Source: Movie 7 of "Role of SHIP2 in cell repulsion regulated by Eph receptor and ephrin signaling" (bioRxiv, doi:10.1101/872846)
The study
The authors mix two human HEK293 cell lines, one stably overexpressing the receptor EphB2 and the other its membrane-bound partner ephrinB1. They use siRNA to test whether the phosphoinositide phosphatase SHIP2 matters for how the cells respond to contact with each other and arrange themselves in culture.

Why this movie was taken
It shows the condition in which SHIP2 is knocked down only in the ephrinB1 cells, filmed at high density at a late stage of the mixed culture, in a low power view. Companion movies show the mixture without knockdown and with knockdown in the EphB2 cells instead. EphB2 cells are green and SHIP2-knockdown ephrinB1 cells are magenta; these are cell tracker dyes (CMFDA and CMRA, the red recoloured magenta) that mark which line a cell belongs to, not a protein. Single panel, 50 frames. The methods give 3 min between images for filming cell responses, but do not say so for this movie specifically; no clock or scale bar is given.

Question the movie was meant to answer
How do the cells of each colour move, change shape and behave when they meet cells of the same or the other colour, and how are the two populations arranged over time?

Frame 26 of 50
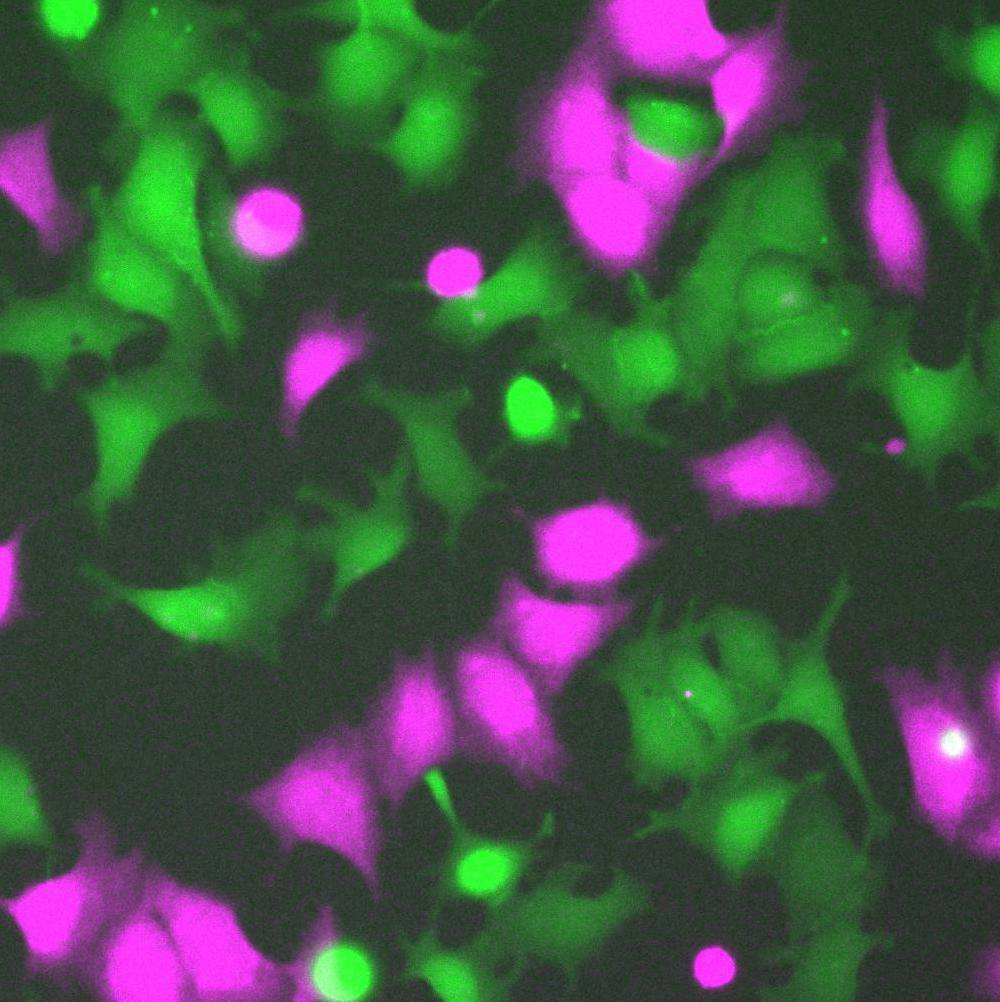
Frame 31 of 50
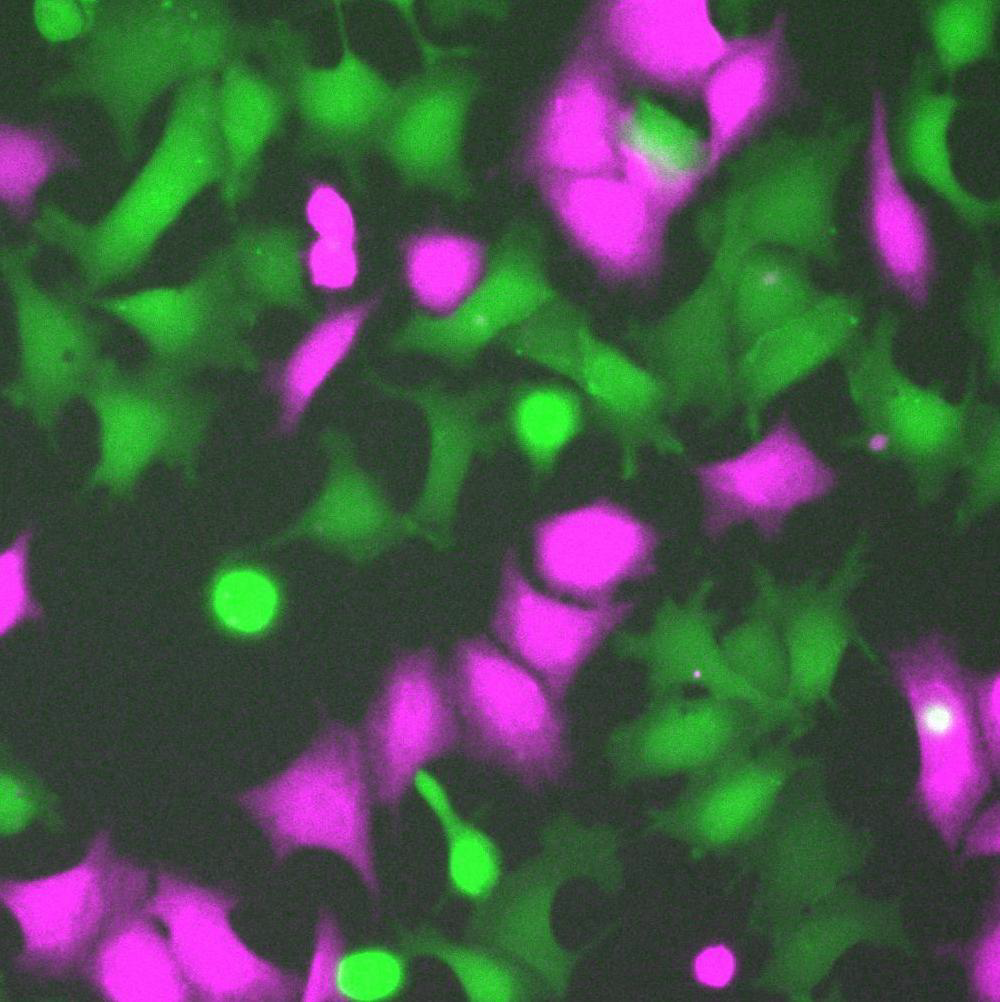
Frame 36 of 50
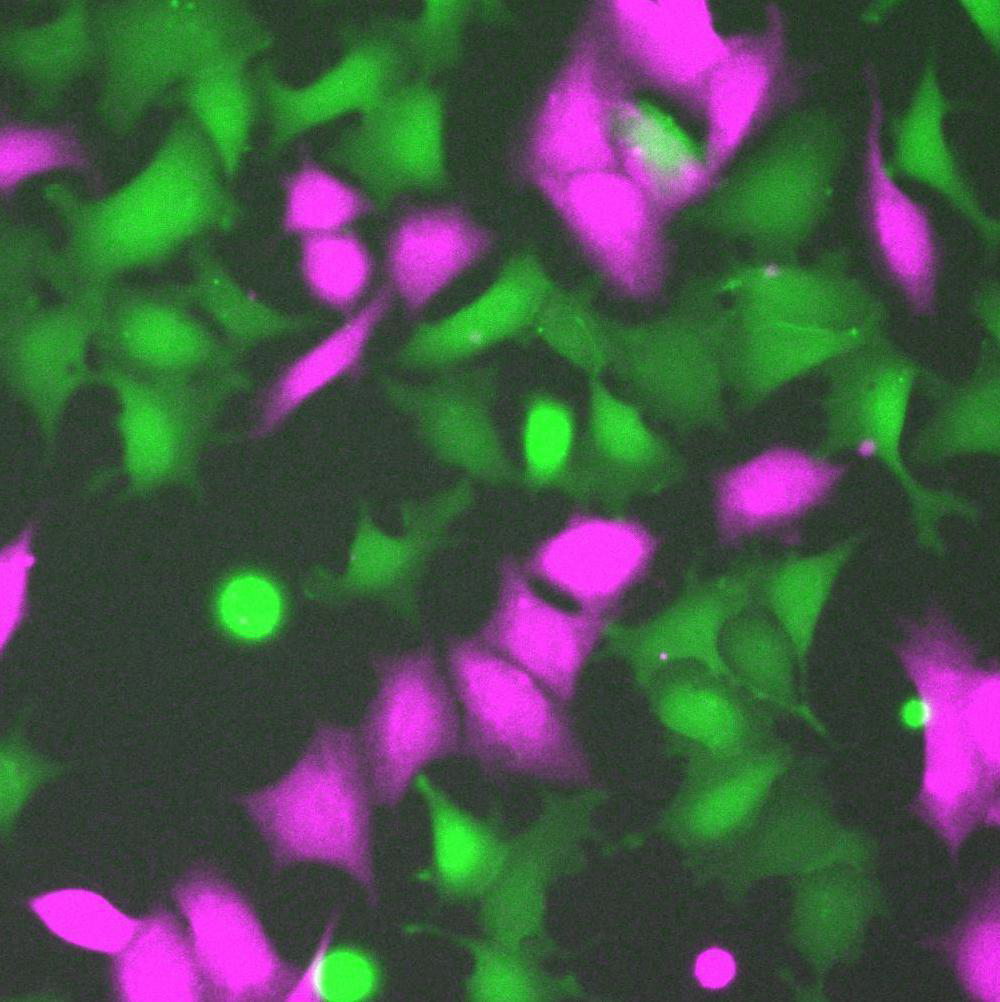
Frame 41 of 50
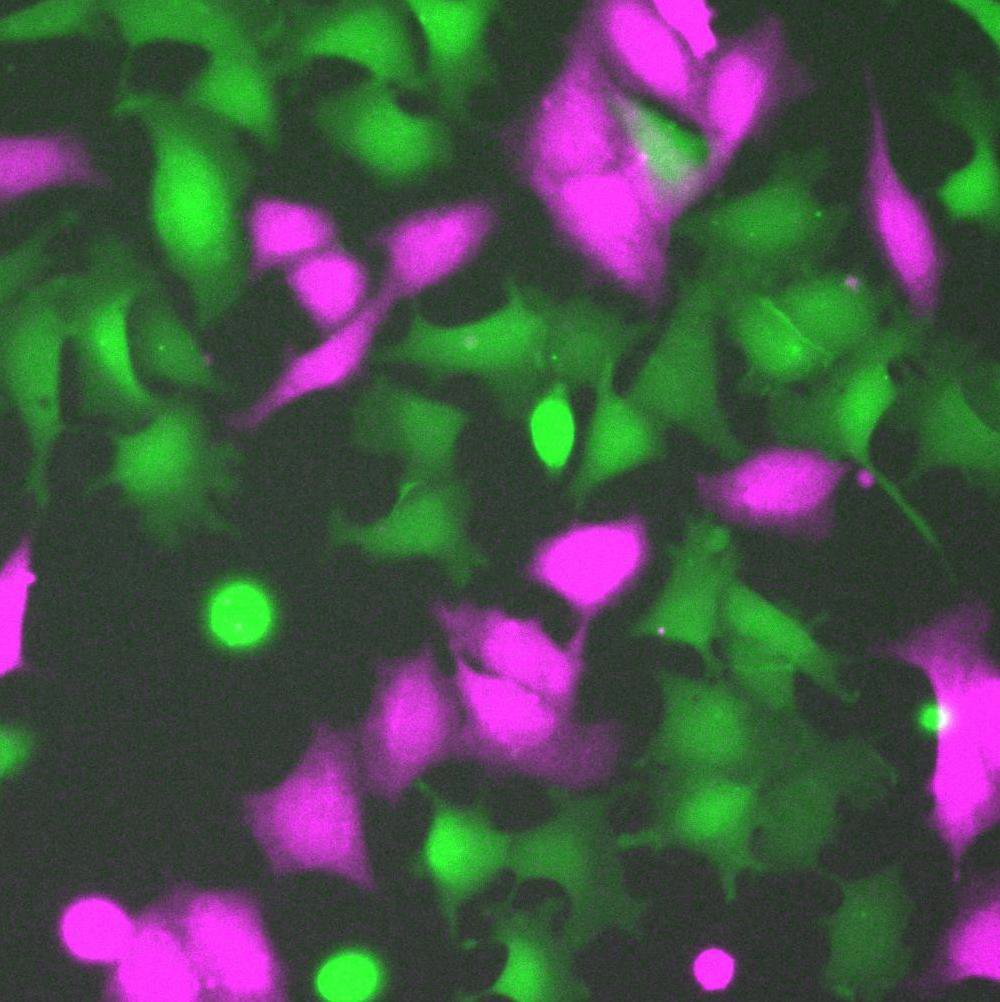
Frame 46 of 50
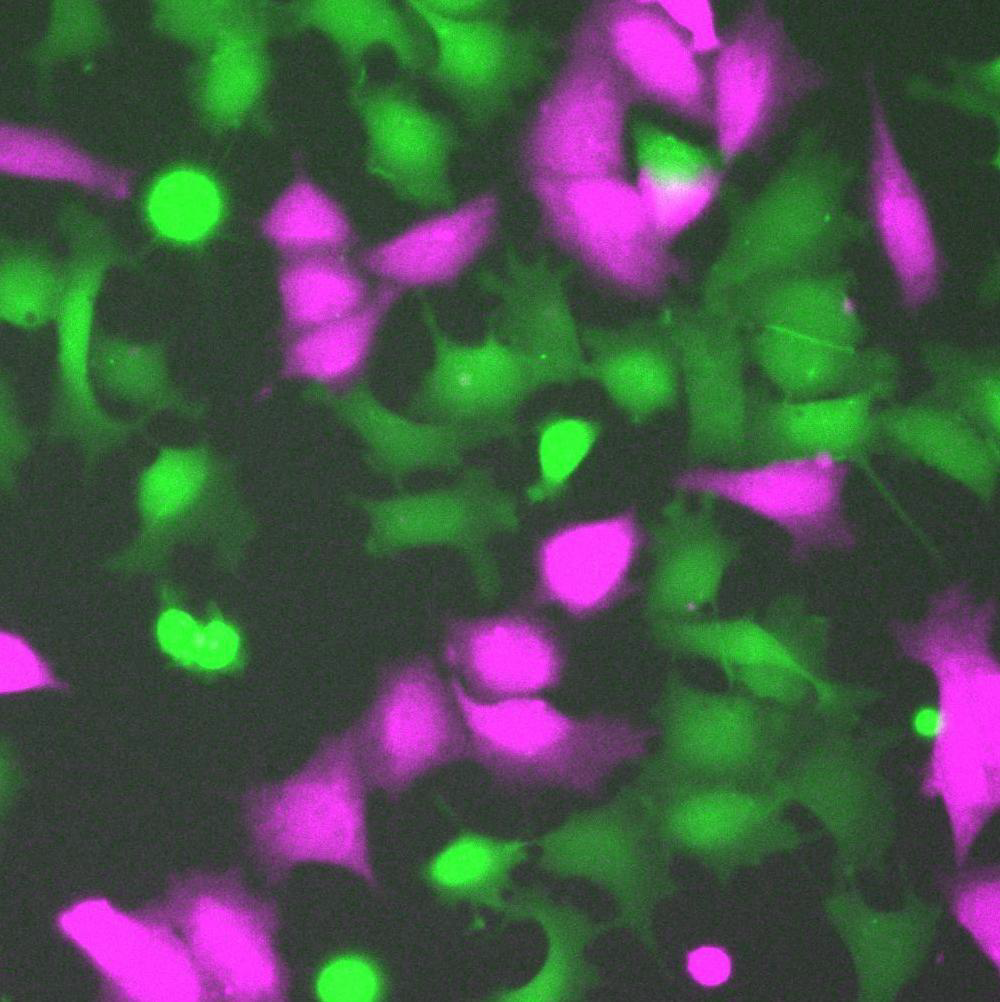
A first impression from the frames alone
CMRA-positive speck appears on an EphB2 cell as the dividing ephrinB1 cell slides off, and then travels with that EphB2 cell. Frames: by about frame 33 a small ephrinB1-dye speck sits at the edge of the EphB2 cell that the mitotic ephrinB1 cell overlapped until about frame 31. In frames 34, 36, 37, 38, 40 and 41 it stays beside that same EphB2 cell as the cell shifts away from the daughters. Known: Eph and ephrin complexes can be internalised in trans, and cells can tear off pieces of a partner. Inference: the dye marks cytoplasm, so this looks more like transfer of a cell fragment (trogocytosis or a captured bleb) than of receptor complexes alone. The blebbing seen during cleavage is a plausible source. It may show one way a mixed contact is broken when the ligand-bearing cell lacks SHIP2.

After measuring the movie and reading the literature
Stray dye speck probably predates the cell division
A small red-dyed speck does ride on one green EphB2 cell after a red cell divides beside it, but a red speck of similar brightness was already on that cell before the red cell covered it, so the movie does not show that a piece was torn off as the cells parted.

Two tests limit this report. The red channel is saturated in the round ephrinB1 cell, so no speck can be followed through frames 19-30. And a comparison of green companions came out against my own reading.

The first reader saw a red speck beside an EphB2 cell just after a SHIP2-knockdown ephrinB1 cell divided and moved off, and read it as a piece torn from the dividing cell. The speck is real: in frames 32-39 it stands 44-61 grey levels over a background varying by 3-5, and it stays with one EphB2 cell to frame 50. Its motion matches that of the cell only modestly in numbers (r 0.70 and 0.41, eight intervals).

The onset is in doubt. Before the round cell covered it, the same EphB2 cell already carried a red speck: frame 5, then blurred, then compact in frames 10-14. Its flux of 2554-3154 in frames 10-13 overlaps the 2575-3475 of the later speck. It meets the round cell's left margin at frames 15-18, with a bulge of 6-9 px, though bulges also occur at frames 1, 5 and 8. One bright red speck was on the cell in 6 of 6 frames checked before and 8 of 8 after. By chance a given green cell would carry a speck of this brightness roughly 7% of the time.

Against one object: a green punctum sits 1-5 px from the early speck, and no comparable one accompanies the late speck. I therefore put a single pre-existing, temporarily hidden particle at about 0.55, an old particle handed to the round cell and back at 0.15, and a new fragment at 0.25. The clear bleb at frame 30 is on the opposite side and gone a frame later.

Red bodies can pass to EphB2 cells without knockdown. In one event in control Movie 4, a body riding on an ephrinB1 cell meets an EphB2 process at frames 31-32 and stays on that EphB2 cell to frame 50. Whether it was torn from that ephrinB1 cell is unknown. With one event per movie, nothing can be said about SHIP2.

The source passages and Figs 3, 4, 5, S1 and S2 do not report the speck. EphB/ephrinB trogocytosis is already documented (PMC6781437).

Seen: a speck before and a speck after on one cell. Untested: identity, origin, and inside versus on top. Transfer at division is not supported.

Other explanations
(1) New fragment left during the f27-31 shape change (trogocytosis or captured bleb): about 0.25. For: the cell blebs, the speck emerges at its left flank, and it lacks the green companion. Against: an earlier speck existed and would then have to vanish; the distinct bleb at f30 is at the lower right and gone at f31.
(2) Old particle transiently attached to the round cell at f15-18, then handed back: about 0.15. The f15-18 bulge fits this as well as overlap does; loss of the green companion could fit too.
(3) Floating debris out of the focal plane: about 0.05 late. Against: compact and with the cell for 19 frames; blurring at f6-9 does suggest that the early particle lay out of focus (inference).
(4) Bleed-through or noise: excluded for the late speck by red excess and low green score.

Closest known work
Nearest: PMC6781437 (passages opened), Gulp1 and EphB/ephrinB trogocytosis. Same: EphB2 and ephrinB1 co-culture, membrane patches and full-length complexes passing between cells as they separate. Different: tagged clusters and scission in time lapse in HeLa cells; no SHIP2, mitosis or cytoplasmic dye in the passages read. What is left as new: nothing demonstrated here. PMC5836524 (passages opened): trans-endocytosis with clathrin/Eps15R for EphB2 repulsion in Co115 cells; receptor complexes, not fragments. PMC5550979 and PMC6546932 (search openings only): EphB2/ephrinB1 repulsion and segregation. PMC9316567 (search opening only): cytoplasm transfer between fibroblasts and cancer cells.

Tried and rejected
Automatic tracking drifted to noise; hand seeds refined to the local maximum were used. A census of red specks over green areas gave 7.6, 7.1 and 6.1 per frame in Movies 7, 4 and 5; it includes cell edges and bleed-through, so no rate comparison between conditions is made. Searching inside or near the round cell at f19-30 found no matching speck. The green-companion test was meant to support identity and came out against it. Not possible here: confocal position of the speck, a membrane marker, counts per separation.

